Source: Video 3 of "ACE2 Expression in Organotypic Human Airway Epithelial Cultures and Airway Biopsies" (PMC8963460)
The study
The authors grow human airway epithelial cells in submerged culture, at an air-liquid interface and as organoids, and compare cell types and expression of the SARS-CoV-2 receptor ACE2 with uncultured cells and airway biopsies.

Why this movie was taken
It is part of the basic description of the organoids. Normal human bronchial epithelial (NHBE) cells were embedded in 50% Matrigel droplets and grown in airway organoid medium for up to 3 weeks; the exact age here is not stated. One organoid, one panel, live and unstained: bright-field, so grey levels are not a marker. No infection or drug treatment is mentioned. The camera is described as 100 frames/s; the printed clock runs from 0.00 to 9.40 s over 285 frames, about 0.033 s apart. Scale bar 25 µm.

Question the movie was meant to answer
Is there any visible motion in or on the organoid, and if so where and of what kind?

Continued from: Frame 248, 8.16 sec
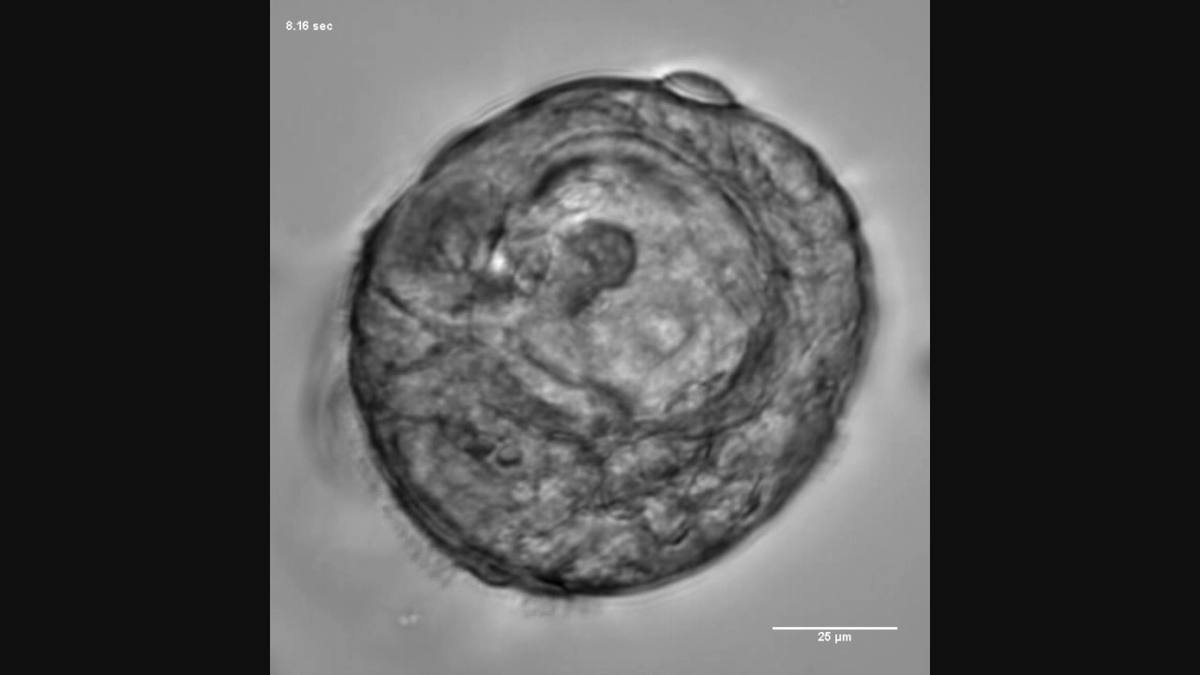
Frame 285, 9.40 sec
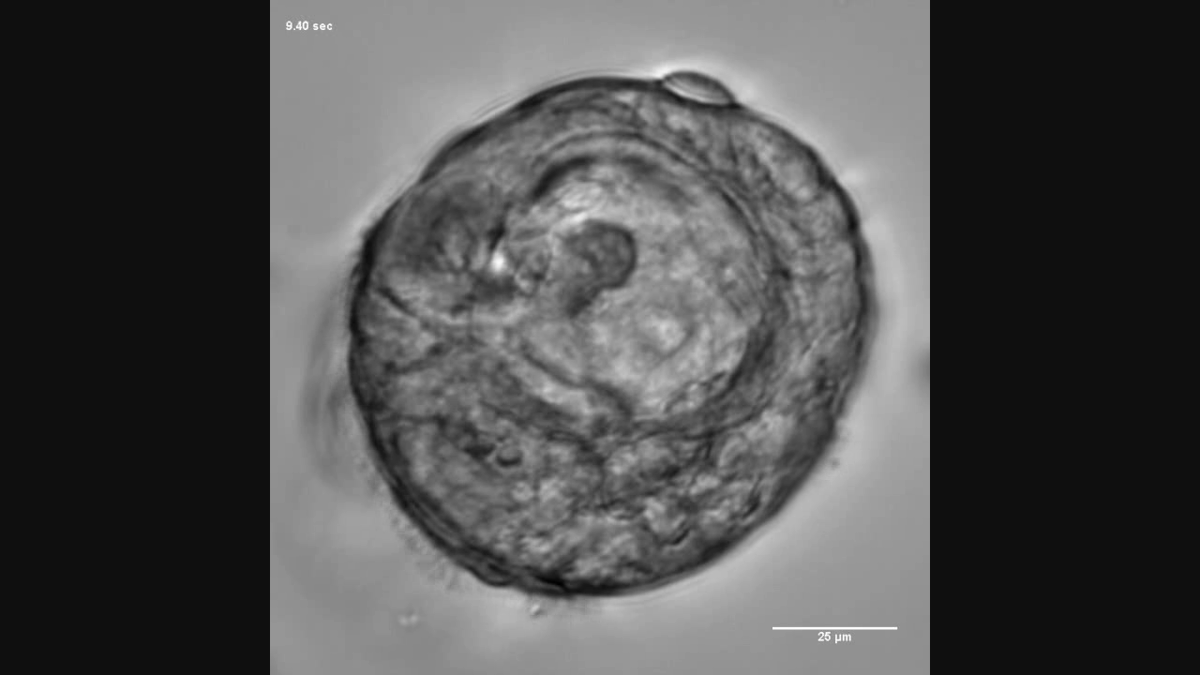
The outward-facing ciliated cells are still bending their cilia at the end of the recording, with no slowing. At lower left, slanted shafts stand out from the wall for several samples, then give way to a softer, beaded edge, probably because the cilia fold toward the surface or swing out of the focal plane. A small bright spot just below the bottom wall appears now, and appeared about 0.2 s and 0.4 s earlier but faded in between. It marks the same phase of the beat there, probably bundled ciliary shafts or tips returning to one position, and fits that patch's rate of about 4.7 per second.

The lower-right projections keep swinging at just over 6 per second, so they are a second beating patch. Across 9.4 s the wall stays in place and the luminal mass shifts by no more than about 0.01 µm overall, yet it trembles at 3 per second beside one of three pulsing areas at the rim of the lumen. Some cells therefore probably have apical-out polarity, while the inner patches may be cilia facing the lumen or outward-facing cilia seen end on.

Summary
This human bronchial organoid, about 100 µm across, is an intact epithelial wall around a probable lumen holding a dark lobed mass. Cilia about 5–6 µm long beat on its outer surface, so those cells probably face their apical side outward. They form a moving fringe over a little more than a third of the visible outline, strongest at lower left and below and fainter up the left flank, plus a separate patch about 15 µm long at lower right. The lower-left fringe reaches nearly the reverse of its opening pose by about 0.1 s, returns by about 0.2 s, and beats just over 5 times per second until 9.40 s without pauses or fading. Three areas at the rim of the lumen also pulse, at about 3.1, 3.6 and 4.5 per second. The lobed mass stays in place but trembles by about 0.02 µm at the slowest of these rates. The epithelium neither rotates nor contracts, and particles beyond the fringe jiggle by about 0.2 µm without drifting off.

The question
Yes, there is motion, and it is ciliary beating. On the outer surface the rates are about 4.7 per second at the bottom, 5.3 at lower left, 5.6 on the left flank and 6.4 at lower right. The printed clock advances unevenly, by 0.03 or 0.04 s, which lets these rates be told apart from faster ones. They are below the 9.4 per second reported for other bronchial organoids (PMC11806626), but temperature is not stated here. The motion inside the outline is equally regular, so it is probably ciliary too. One focal plane cannot say whether those cilia face the lumen or lie on the outer surface above or below focus. No consistent wave along the fringe and no stroke direction is established.

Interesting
First, only parts of the outer surface carry cilia. Apical-out organoids also occur elsewhere in mixed Matrigel gels (PMC9089294), and a stained organoid from the same study bears acetylated-tubulin tufts on its outside. Outward apical faces would expose apical receptors to the surroundings. Staining acetylated tubulin, ZO-1 and a basal marker through this whole organoid would show whether it has mixed polarity.

Second, each patch keeps its own rate for 9.4 s, from 3.1 to 6.4 per second. The cells may differ in maturity or in load from gel or mucus; that is a guess. The difference in rates is certain. High-speed imaging before and after release from Matrigel would test load.

Third, the lobed mass trembles with the patch beside it but is not carried round. It is probably attached to the wall or held in thick mucus. Focusing through the lumen, staining MUC5AC and adding a mucolytic would separate these, and show on which face the inner patches lie.

